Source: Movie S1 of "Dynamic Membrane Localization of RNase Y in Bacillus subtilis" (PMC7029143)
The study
RNase Y is an endoribonuclease that initiates mRNA decay and is anchored to the inner cell membrane by an N-terminal transmembrane domain. The authors use live-cell fluorescence microscopy and particle tracking to study its distribution and behaviour.

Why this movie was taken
It is part of the basic description of the protein in untreated living cells. Strain SSB2063a carries RNase Y fused at its C-terminus to GFPmut1 with the A206K (monomeric) mutation, which reduces GFP self-association; the fusion is expressed from a xylose-inducible promoter at amyE. Cells were in mid-log phase in SMS minimal medium, on an agarose pad at 37°C. Single greyscale panel: bright signal is RNase Y-mGFP. TIRF illumination selectively excites fluorophores near the glass, so mainly the cell surface facing the coverslip is seen. Laser illumination was continuous, 100 ms exposure. The caption gives 30 s in total, but the file has 100 frames, so the exact frame interval is unsure. No clock or scale bar; camera pixel size 64 nm, if not rescaled.

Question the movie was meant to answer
How is RNase Y distributed at the cell surface, and does that distribution change over seconds?

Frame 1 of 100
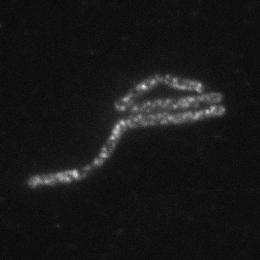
RNase Y is spread over the inner membrane of these *Bacillus subtilis* rods, unevenly concentrated into many small patches. Each molecule is held by an N-terminal transmembrane segment, with its coiled coil and catalytic part facing the cytoplasm. From there it makes the first internal cut in many mRNAs, and exonucleases such as PNPase and RNase J1 then degrade the fragments. Transcripts must therefore reach the membrane, so where the enzyme sits and how freely it moves should affect which RNAs it meets.

RNase Y-mGFP marks the coverslip-facing membrane of several rods, some end to end in a bent chain and others lying alongside. It reaches along their whole length, with dense bright foci over a dimmer continuous signal and no consistent enrichment at poles or apparent cell junctions. One focus in the uppermost chain is especially bright, and the thin, dim stretch in the lower chain may be membrane lifted out of the TIRF field rather than depleted of enzyme.

The foci could be assemblies of several RNase Y molecules, the dim signal probably single molecules or small oligomers moving during the exposure. Chance overlap of crowded molecules could also look punctate. The coming frames test whether these patches stay put, move or dissolve within seconds.

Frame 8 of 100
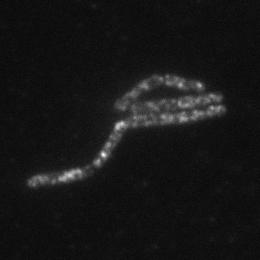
RNase Y is rearranging within the membrane while the cells stay still. Over seven frames (about 0.7 s if frames follow each other at 100 ms, about 2 s if 30 s spans the file), most of the fine pattern of patches is redrawn, too fast for growth or new synthesis. The brightest focus in the uppermost chain weakens into its surroundings, while one in the slanted cell of the lower chain stands out over several frames at nearly the same place. The bend above it also stays enriched, so mobility is not uniform.

Lateral diffusion of anchored molecules and small complexes probably drives this, perhaps slowed where enzymes self-associate or engage RNA. Foci may move, merge or fall apart; these frames cannot reliably separate those options in such crowded membranes, and bleaching or chance overlap can also change a spot's brightness. The thin stretch in the lower chain stays dim, consistent with a fixed geometric cause.

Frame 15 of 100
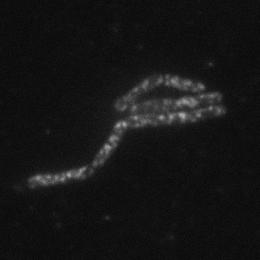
RNase Y keeps redistributing along the membrane, but its strongest concentrations outlive the fine pattern around them. The bright focus in the slanted cell loses its prominence within about three frames, after holding nearly the same place for about ten (1 or 3 s). The one at the free end of the uppermost chain, there since the start, fades only at the end of this interval. New foci stand out in the long straight chain, one keeping nearly the same place over the last three frames. Some assemblies therefore probably pause or move slowly while their neighbours reshuffle, although dissolution, departure and bleaching would all look alike here.

Broader differences last longer. The middle chain keeps one enriched stretch while its inner pattern changes, which could mean slower exchange or simply membrane lying closer to the glass. The bend also stays enriched throughout, at about 1.4 to 1.7 times the long straight chain beyond it, even though it eases in the last two frames. A narrow dark gap near the apex of the uppermost chain stays put, probably a junction between cells, with no lasting RNase Y accumulation.

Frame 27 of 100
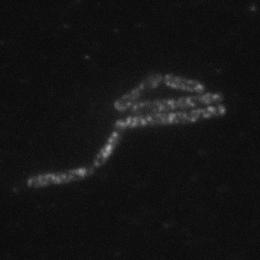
RNase Y's broader concentrations also turn over within these twelve frames (about 1.2 s or 3.6 s, depending on the true interval). The enriched stretch of the middle chain breaks into changing foci and is nearly even with the inner part by the end, although the cell keeps its outline. This weakens my earlier idea that this stretch was simply membrane lying closer to the glass, and better fits enzyme spreading laterally. The thin stretch of the lower chain regains signal while the rest of its cell bleaches, so it nearly matches its neighbours and a fixed geometric cause is not enough there either; a narrow gap beside it stays dark.

The bend stays enriched until the last few frames, then falls toward its neighbours, so its concentration is long-lived but not permanent. One focus near the outer end of the long straight chain holds almost the same place through the whole interval, and another lasts midway along the slanted cell from about frame 20. These probably hold slow complexes of RNase Y, since freely diffusing molecules would leave such small spots quickly.

The left cell of the uppermost chain dims first; its neighbour beyond the probable junction holds its signal until about frame 24, then dims too. Uniform bleaching alone would not explain that difference in timing; redistribution around the cell's circumference or a slight change in distance from the glass could contribute.

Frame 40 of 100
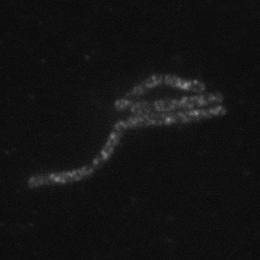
RNase Y refills membrane that looked sparse earlier, which shows that its local depletion is reversible. The left cell of the uppermost chain regains patches beside the probable junction. Bleaching cannot restore signal, so enzyme probably diffused in from the sides or non-illuminated face of the cell, though a slight change in distance from the glass remains possible. The bend does the opposite: it sinks below the long straight chain around frames 30 to 35, then returns to about the same level, so its enrichment is not fixed by cell shape alone.

Persistence varies widely. A focus near one end of the middle chain lasts only a few frames, while the right cell of the uppermost chain keeps a broad enrichment through most of the interval as its internal pattern shifts. In the long straight chain, the focus near the outer end fades only at the end of the interval, and another farther in stays prominent throughout while shifting slightly along the cell. Slower assemblies or repeated local encounters could explain such long-lived spots.

The long straight chain dims overall, about as much as all the cells together; under continuous illumination this is probably GFP bleaching rather than loss of RNase Y.

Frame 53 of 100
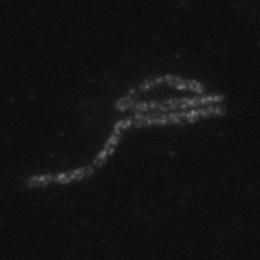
RNase Y keeps exchanging across the membrane, but a few concentrations outlast most of their surroundings. In the right cell of the uppermost chain, an enriched patch stays within a short stretch through all 13 frames (about 1.3 or 3.9 s) while changing shape and brightness. In the long straight chain, one focus keeps nearly the same place until about frame 50, and another creeps slowly toward the bend. Assemblies that gain and lose members, or molecules held back by one another or by RNA, could explain this; successive unrelated crowding is less likely but not excluded.

In the neighbouring left cell, patches beside the apex hold through the first half, then lose prominence. The dark gap there becomes shallower toward the end but never closes, and its place does not change. That fits a cell junction, with blur from bright foci beside it varying how deep it looks.

The chains keep their outlines and dim only slightly, probably from continued bleaching. Enrichments near the visible ends come and go within the interval.

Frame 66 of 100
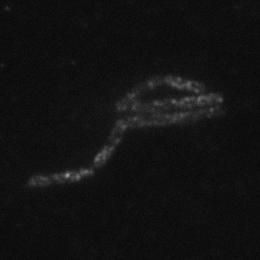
RNase Y-mGFP dims unevenly from cell to cell while its fine pattern keeps turning over. The long straight chain loses about a quarter of its signal, whereas the end cell of the lower chain loses almost none; bleaching under shared illumination would not by itself make that difference. In the uppermost chain both cells dim only slightly, but the right one remains brighter and the step beside the apex sharpens. A completed septum would stop membrane-bound enzyme from mixing between the two, so this step again favours a cell junction there, though different heights above the glass could also produce it.

Within that right cell, the brightest foci shift toward the apex, then give way to an elongated patch. This makes the single persistent assembly I considered earlier less likely; small complexes exchanging within an enzyme-rich membrane fit better.

Beyond the bend, the straight stretch of the lower chain shows discrete foci early; a close pair lasts a few frames, and the one that had been creeping toward the bend is gone soon after frame 60. The stretch then becomes dimmer and more even. Bleaching probably contributes, but the middle chain beside it keeps distinct foci along its outer half, so dispersal of enzyme or slight lifting from the glass may add to it.

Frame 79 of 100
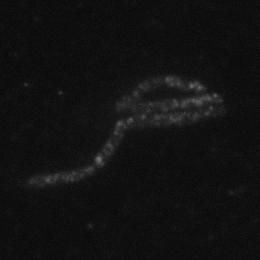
RNase Y gathers more tightly near one end of the slanted cell while its pattern elsewhere keeps turning over. The lower half of that cell is enriched throughout, and the enrichment narrows into a compact focus beside the gap that separates it from the end cell. Membrane-bound complexes may meet and slow there, perhaps on shared RNA. The changing shape fits exchange among small complexes better than one rigid assembly. The gap is probably a cell junction, but one focus does not make junctions preferred sites.

In the end cell, the brightest focus is gone within two frames, but a second one beside it lasts about ten frames while fading, before the pattern becomes dimmer and more even. The right cell of the uppermost chain keeps its signal while its left neighbour dims, and ends with patches near the apex and the free end and less between. The middle chain shows a similar contrast: its outer half stays about one and a half times as bright as its inner half or more, which could mean two cells or unequal contact with the glass.

Foci reappear in the straight stretch beyond the bend, so its evenness in my last note was transient. The bend is enriched relative to that stretch in every frame, so it has regained the long-lived concentration it showed early on.

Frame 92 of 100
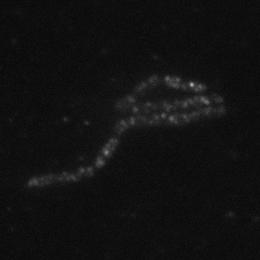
RNase Y condenses into one compact focus in the right cell of the uppermost chain while the surrounding pattern keeps turning over. The patch near that cell's free end stays broad at first, then gives way to a small, bright focus that holds almost the same place through the last six frames (about 0.6 or 1.8 s). Bleaching cannot brighten a spot, so several molecules probably came together there or a complex arrived and slowed, perhaps by self-association or on a shared RNA. It is the sharpest candidate yet for a slow assembly, which tempers my earlier preference for small exchanging complexes alone.

Other concentrations differ in lifetime. The focus beside the slanted cell's lower gap broadens and weakens; one then builds up across the gap at the facing end of the end cell, lasts several frames and fades, and another ends midway along the slanted cell. These need not be the same molecules, particularly if a septum closes the gap. A focus just beyond the bend stays near its place for most of the interval, and a small one newly stands out at the inner end of the middle chain. The dark gap at the apex stays in place, which again favours a cell junction.

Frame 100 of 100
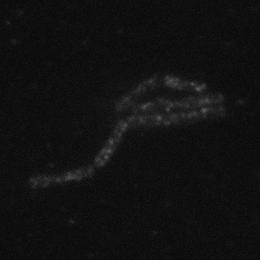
RNase Y moves along the membrane as a focus that can be followed. A small spot at the inner end of the middle chain stays distinct and travels about 0.6 µm along the cell in these eight frame steps (0.8 or 2.4 s), to become one of the brightest there. A complex diffusing in the membrane would do this, although one path cannot show whether its motion is random or its members stay the same.

The most compact focus, in the right cell of the uppermost chain, instead disperses. It is still sharp one frame later, then weakens as a second focus brightens toward the free end, and both blend into a broader patch. The complex probably broke up or moved on, though bleaching could contribute. With the frames before, it stood out for less than about 1 s or 3 s, shorter than several foci seen earlier.

The slanted cell's strong focus likewise fades, a second patch forms near it for a few frames, and many small puncta remain as the sparse stretch toward the bend partly refills. A new focus appears near the outer end of the long straight chain and holds over the last two frames. Meanwhile the apex gap and the brightness step beside it remain, consistent with a septum separating two enzyme pools.

Overall dimming is probably bleaching. RNase Y still lies along the whole visible membrane. The RNA content and oligomeric state of its foci remain unknown here.

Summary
RNase Y is tethered to the inner membrane, where it makes the first cut in many mRNAs. Its movement along that surface should affect which transcripts it meets. RNase Y-mGFP covered the visible membrane of every rod in frame 1, as dense patches over a dimmer signal. By frame 8 (about 0.7 or 2 s, for a 10 s or 30 s movie) most of the fine pattern had been redrawn, too fast for growth or synthesis; lateral diffusion probably drives it. The middle chain's enriched stretch evened out by frame 27 (2.6 or 8 s), though its outer half was enriched again around frames 57–85. A thin stretch of the lower chain had recovered by about frame 25, and patches returned beside the apex by frame 40 (4 or 12 s). Some foci lasted much longer than the pattern around them: one in the long straight chain held its place from about frame 15 to 39 (2.4 or 7 s). A compact focus stood out in frames 87–94 and dispersed, while another travelled about 0.6 µm along the middle chain in frames 92–100. The cells kept their outlines while overall signal fell to about a third, probably by bleaching.

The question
The movie answers this partly. It shows clearly that RNase Y lies along the whole coverslip-facing membrane in uneven patches, with no concentration at free poles or dark gaps that lasts the whole movie; the nearest to one is the bend of the lower chain. It also shows that this distribution changes within seconds: the middle chain's enriched stretch in frame 15 is gone by frame 27, and the slanted cell's strong focus in frame 79 is replaced by many puncta in frame 100. Brightening of new foci and refilling of sparse membrane argue against bleaching alone. At least one focus can be followed as it moves, but for most the movie does not show whether they move, merge or dissolve. It does not show how many molecules they hold, or exact rates, because membranes are crowded and frame timing is uncertain.

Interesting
1. RNase Y foci differ in lifetime: many vanish within a few frames, while some hold nearly the same place for ten to twenty-five. In other work about half of RNase Y molecules moved slowly, and rifampicin freed most of them (PMC8565344), which suggests RNA binding. Yet foci are reported to become more abundant and larger after transcription arrest (PMC10303841), so slow foci need not be RNA-bound and may be self-associated. Confidence is good for the difference, low for the cause. Sparse single-molecule tracking within foci, with rifampicin and cleavage-deficient or coiled-coil mutants, could separate these.

2. The right cell of the uppermost chain stays brighter than its left neighbour, with a step at a dark gap that never closes (frames 66–100). A septum may separate two enzyme pools, perhaps of unequal size, though height above the glass could differ. Confidence is moderate. A membrane dye and bleaching one cell while watching the other would test it.

3. RNase Y stays concentrated at the bend of the lower chain for about the first 26 frames, loses that around frames 28–36, and is enriched again through most of the rest. The chain narrows just beyond the bend, so this may be a cell end beside a junction. Membrane shape or slowed diffusion might favour it; a closer approach to the glass may add to it, but fixed geometry alone would not explain the loss and return. Confidence is moderate for the pattern, low for the cause. Averaging many bent cells against a uniform membrane marker would test this.

